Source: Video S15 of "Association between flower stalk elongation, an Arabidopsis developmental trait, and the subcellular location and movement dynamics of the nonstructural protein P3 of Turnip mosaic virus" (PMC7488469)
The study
The authors compare P3 from two virus strains, UK 1 and JPN 1, which affect Arabidopsis development differently. They express fluorescently tagged P3 in Nicotiana benthamiana leaves by agroinfiltration and follow it by confocal microscopy.

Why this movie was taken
P3 was co-expressed with a second viral membrane protein, 6K2, from the same strain (probably JPN 1; UK 1 cannot be excluded), in epidermal cells of otherwise healthy leaves, about 1 day after infiltration. Green is P3-GFP, red is 6K2 fused to cherry fluorescent protein (ChFP), purple is chlorophyll autofluorescence, marking chloroplasts. The left panel is the colour overlay; the right panel appears to be the transmitted-light view of the same field. Scale bar 20 µm. The frame interval is not given, and it is not stated whether the focal plane was held constant.

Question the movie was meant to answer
Where are P3, 6K2 and chloroplasts in the cell, and how does each signal behave relative to the others?

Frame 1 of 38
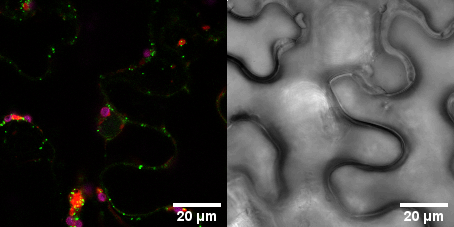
These are leaf epidermal pavement cells, whose lobes interlock like jigsaw pieces. A large vacuole fills each cell and presses the cytoplasm into a thin layer against the wall, so ER, small organelles and chloroplasts lie along the cell outline or around the nucleus. Actin and myosin normally keep this layer streaming. No virus is replicating here; the cells make only two viral membrane proteins. In other work, potyviral 6K2 remodels ER exit sites into vesicles that can dock at chloroplasts and support replication, and 6K2 alone is enough to clump chloroplasts (PMC3656112), while P3 associates with ER and forms mobile, Golgi-linked puncta. The movie can test whether the two travel together or merely meet.

At this moment P3-GFP sits in many submicron to micron-sized puncta strung along the cortical cytoplasm, over a fainter, continuous signal that is probably ER. It also outlines a rounded body about 11 µm across, probably the nucleus with its envelope, with a chloroplast beside it; a weak haze inside may come from envelope above and below the section or from some soluble GFP. 6K2-ChFP is more concentrated, in patches around this body and against several chloroplasts, and in one large aggregate dotted with P3 puncta at its edge and within it. Most cortical P3 puncta lack obvious 6K2, so association appears local. A single optical section cannot show whether P3 and 6K2 share membranes or are only packed closely.

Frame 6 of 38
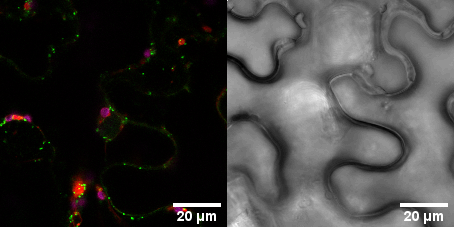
The cytoplasm is streaming unevenly, carrying the large 6K2-ChFP aggregate and its P3 puncta about 5 µm along the cell over these frames, with neighbouring chloroplasts shifting the same way. The walls in transmitted light and the nucleus hold still, so this is intracellular transport, probably actomyosin-driven, rather than sample drift. P3 puncta are not fixed within the aggregate: they start scattered through it and end mostly along one flank, while a 6K2 ring bearing P3 puncta comes into view behind it. Rotation or movement through the optical section could contribute to both changes.

On the cortical strand below the nucleus, a tight P3 cluster separates within two or three frames into single puncta, some of which leave, so these are distinct carriers that meet briefly, consistent with Golgi-linked bodies. By contrast, 6K2 patches beside the perinuclear chloroplast and several others barely move. So P3 is the more mobile partner in the cortex, yet the two proteins travel together within the aggregate.

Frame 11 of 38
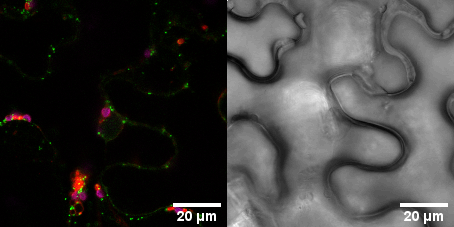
The large 6K2 aggregate slows to a creep of about 2 µm, and a different level of it comes into view: its section shrinks by more than a third to frame 8, then more than doubles to become, by frames 10-11, a longer cluster of lobes, with two sharp chloroplasts at its base and the 6K2 ring below. P3 puncta remain studded among the lobes, mostly as separate spots, so 6K2 probably forms a pile of membrane bodies with P3 carriers lodged between them. None of this is growth. The cell walls change appearance in step, first one way to frame 8 and then abruptly the other way by frame 10, so the optical level moved; that also accounts for much of the fading of P3 puncta around a neighbouring cell's lobe and beneath the nucleus, though streaming could add to it.

The 6K2 patch wedged between chloroplasts in the neighbouring cell persists while P3 puncta around it change, supporting stable 6K2-chloroplast contact. Along the cortical strand, P3 spots reappear near the same sites, and one stays where the strand meets the nucleus. Some carriers probably pause there, perhaps at ER-anchored sites, but individual puncta cannot be tracked reliably at this sampling.

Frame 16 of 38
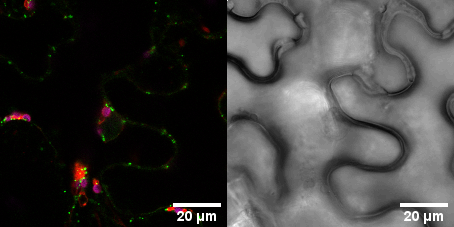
The large 6K2-ChFP aggregate is moving again, now toward the end of the cell holding the nucleus: it covers 4-5 µm, nearly all after frame 13, while the nucleus stays put. A chloroplast at its base and a hollow 6K2 ring behind it move the same way, so streaming probably carries membranes and plastid as one loosely linked assembly. The aggregate's small lobes and loops sharpen at frame 12, with a last step in optical level, then blur into a compact mass as P3 spots gather on one flank. The walls look unchanged during that blurring, so the assembly itself probably turns or moves in depth, rather than its bodies fusing. The rings range from about 2.5 µm across to one of about 4 by 5.5 µm and enclose no chlorophyll, so 6K2 bounds some other compartment or a membrane fold.

Beside it, a smaller 6K2 body stays capped on its chloroplast while both shift about 3 µm, stronger evidence for attachment than proximity at rest. P3 behaves more independently: spots line up briefly beside the rings, and a small group shifts along the nuclear edge, perhaps on perinuclear ER.

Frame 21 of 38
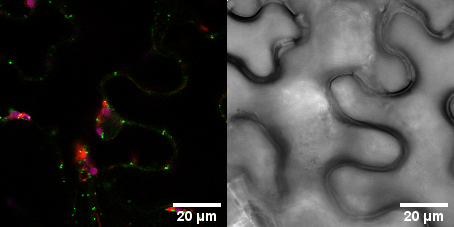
Streaming has picked up and carries the large 6K2-ChFP aggregate a further 8 µm or so toward the nucleus, about three-quarters of it after frame 18, while the nucleus and walls stay put. The 6K2 ring follows and covers slightly more, about 10 µm, so the train closes up; this supports a linked but flexible assembly drawn along by actomyosin. The neighbouring chloroplast moves about 8 µm the same way and ends up beside the ring, but its 6K2 cap, still clear at frame 19, dims and is lost from view by frame 21. That weakens my earlier case for firm attachment, although the optical level shifts over these frames and the cap may simply have left the section.

P3 puncta on the aggregate's flank thin to a few spots, while others line up in files behind it, near a thin 6K2 thread; these are probably carriers on cytoplasmic strands. Whether any came off the aggregate cannot be told. At the nucleus, 6K2 brightens above the perinuclear chloroplast, indicating local arrival or refocusing rather than synthesis, since a chloroplast and a 6K2 body in the upper cortex fade meanwhile.

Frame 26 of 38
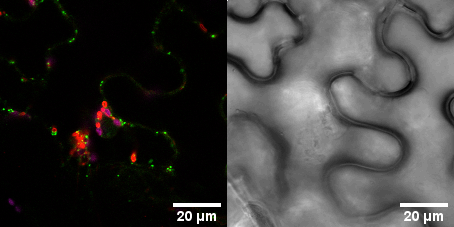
The cell still draws the 6K2 assembly toward the nucleus, but more slowly: its core advances about 4 µm, while the trailing ring and the chloroplast beside it advance about 6-7 µm, fastest at first, so the chain shortens. The assembly also moves in depth: to frame 23 its visible section shrinks to a dim core while the walls look unchanged, so it slips out of the optical section, and it fills out again only when the level shifts after frame 23. Linked bodies bunching up as streaming slackens fits the shortening, though this tilt through the section could contribute.

From frame 24, 6K2 beside the nucleus resolves into a row of about four rounded bodies, 2-3 µm long, packed against the perinuclear chloroplasts; some have hollow centres. A focus change best explains this, since distant cortex and walls change together, so last interval's brightening there was probably refocusing too. The bodies are likely 6K2-rich membrane compartments, not a coat on the nuclear envelope.

P3 keeps a separate pattern: it clusters beside a small 6K2 ring in the neighbouring cortex and dots the aggregate, with little overlap. Some P3 spots resolve into tiny clusters or rings about 1 µm wide, resembling Golgi stacks, though no Golgi marker confirms this. Docking fits better than extensive membrane sharing.

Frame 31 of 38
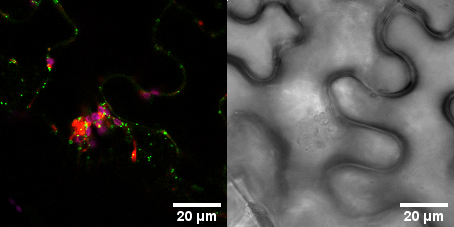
Streaming of the 6K2 assembly pauses and then resumes: the core barely moves to frame 28, then covers about 4 µm by frame 31, bringing its outline up against the chloroplasts clustered at the nucleus. Its trailing ring and adjacent chloroplast advance about 5-6 µm over the interval, so the chain keeps closing up. Much of the change around it looks like refocusing: from frame 29 the nuclear interior and the row of 6K2 bodies fade while distant cortical chloroplasts sharpen and P3 puncta appear across the cell face. So these bodies have not necessarily dispersed, nor have new P3 carriers necessarily formed.

An isolated 6K2 body below the nucleus stays put as its tail toward the cortical strand becomes clear, about 6 µm long. It is probably a membrane tubule or strand tethering the body, either stretching or entering focus. P3 spots sit on the body and near the tail's far end. In the upper neighbouring cortex, a chloroplast, 6K2 patch and P3 puncta remain adjacent but distinct, supporting local three-way contact. Overlapping spots on perinuclear 6K2 now allow closer association than I suggested, though superposition could produce them.

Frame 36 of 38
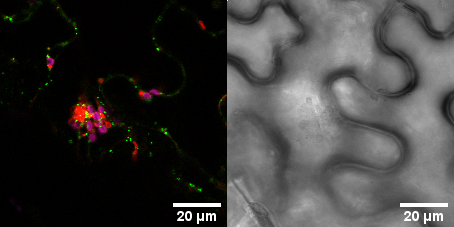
The streaming cytoplasm finishes bringing the 6K2 assembly in among the chloroplasts at the nucleus. The aggregate moves about 5 µm alongside them, mostly by frame 34, then nearly stalls, leaving one compact cluster of 6K2 lobes, rings and at least six chloroplasts. Actomyosin flow probably delivered it and crowding or tethering holds it, though refocusing adds detail: around frame 33, 6K2 spots and chloroplasts on the neighbouring lobe sharpen without moving.

One 6K2 outline at the cluster's trailing edge now seems to surround chlorophyll, so my statement that the rings enclose none does not hold for all; another nearby is clearly empty. P3 spots gather between the aggregate and the chloroplasts, but a P3 ring just over 1 µm wide stays in place as the aggregate slides past, so nearby P3 carriers are not all tethered to it.

Below the nucleus, the bulbous 6K2 body becomes a narrow, kinked rod about 8 µm long. This suggests a flexible tubule, although tilting through the section could look similar. From frame 33 a much thinner, gently curved 6K2 strand, about 15 µm long, also appears, meeting the rod's tail where several P3 puncta cluster; another P3 spot sits still along it. The rod is therefore probably part of a branching strand of cytoplasm or ER on which P3 carriers pause.

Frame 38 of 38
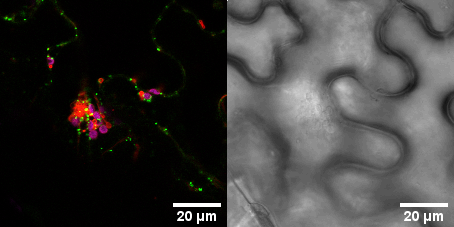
The 6K2-chloroplast assembly is still creeping along beside the nucleus, by 1-2 µm in these two frames, slightly faster than just before, so it is not firmly anchored. P3 carriers rearrange around it: more P3 puncta line the cleft between the aggregate and the chloroplasts, some overlapping 6K2, so P3 bodies probably collect where these membranes meet, although overlap in one section does not prove a shared membrane.

A thin, straight 6K2 process runs along the chloroplasts on the cluster's far flank, little changed over these frames, with P3 spots beside it. Thin strands about 10 µm long also trail back from the cluster, one of them, carrying 6K2, from the trailing ring. They are probably tubules or cytoplasmic strands that could guide or tether the cluster. The kinked 6K2 rod below the nucleus dims without moving as the thin curved strand joining its tail becomes clearer, while a 6K2 body on the neighbouring lobe resolves into a hollow ring. Refocusing explains all three, and it weakens my suggestion that the rod is a bent tubule.

Across the movie, 6K2 forms larger bodies, many beside chloroplasts, whereas P3 occupies separate, mobile puncta that meet them locally. The two travel together on the aggregate but not throughout the cell.

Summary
These pavement cells stream a thin layer of cytoplasm around a large vacuole, carrying two viral membrane proteins without a replicating virus. The frame interval is unknown, so times are frame numbers. At frame 1, P3-GFP marks small cortical puncta over a fainter, probably ER, signal, while 6K2-ChFP forms larger bodies, many against chloroplasts. The largest 6K2 aggregate, studded with P3, moves in bursts: about 5 µm by frame 6, a creep to frame 13, faster transport to frame 21, a pause at frames 26-28, and another burst to frame 34. It travels roughly 35-40 µm in total, with a 6K2 ring and several chloroplasts, while walls stay put, so actomyosin streaming is the likely driver. From frame 34 it creeps within a compact cluster with at least six chloroplasts at the nuclear position; the nucleus itself has left the section. P3 puncta keep rearranging, gathering in the cleft between aggregate and chloroplasts. The optical level is steady only in stretches (frames 1-6, 12-17, 21-23, 33-36) and ends far from where it began, so many appearances and losses are uninterpretable.

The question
The movie answers this partly. P3 lies mainly in separate cortical puncta (frames 1, 11, 21), probably including Golgi-linked bodies, with fainter cortical and perinuclear signal. 6K2 occupies larger patches, rings and lobes, often beside chloroplasts (frames 1, 31, 38), although some bodies stand alone. P3 meets 6K2 locally: it rides on the moving aggregate (frames 1-38) and shows some overlap at the final cluster (frame 38). Away from the aggregate only about a fifth to a third of P3 puncta lie on detectable 6K2, still more than chance placement nearby would give. 6K2 and chloroplasts move together (frames 13-38), though one 6K2 cap is lost by frame 21. Shared membranes, direct binding and individual P3 routes remain unresolved, because of single sections, changing focus and unknown timing.

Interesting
1. A 6K2-chloroplast assembly gathers at the nuclear position. In other work 6K2 alone, but not P3 alone, clumps chloroplasts, and this needs actomyosin (PMC3656112), so 6K2 might link plastids here; but infiltration with common Agrobacterium strains also clusters plastids around nuclei (PMC4062310). I am confident of the transport, unsure of its cause. Compare 6K2 alone, P3 alone and an empty vector in the same bacterial strain, in timed z-stacks with a nuclear marker, with and without latrunculin B.

2. Some 6K2 bodies are hollow rings, from about 2.5 µm across to 4 by 5.5 µm (frames 12-18); one outline apparently surrounds chlorophyll (frame 36), another does not. A companion movie of the study also shows a hollow, chlorophyll-free 6K2 ring travelling along a wall. They could be vacuole-like compartments, folded ER or plastid wrapping. The rings are clear, their identity unknown. ER, tonoplast and plastid-envelope markers with correlative electron microscopy would tell.

3. Thin 6K2 processes, 6-15 µm long, extend near bodies or chloroplasts (frames 21, 31, 33-38), some with P3 puncta on them. They may be ER tubules, cytoplasmic strands or tethers, or less likely follow stromules. My confidence is moderate for the structures, low for tethering. Image ER and stroma markers, then sever processes by laser and watch for release.

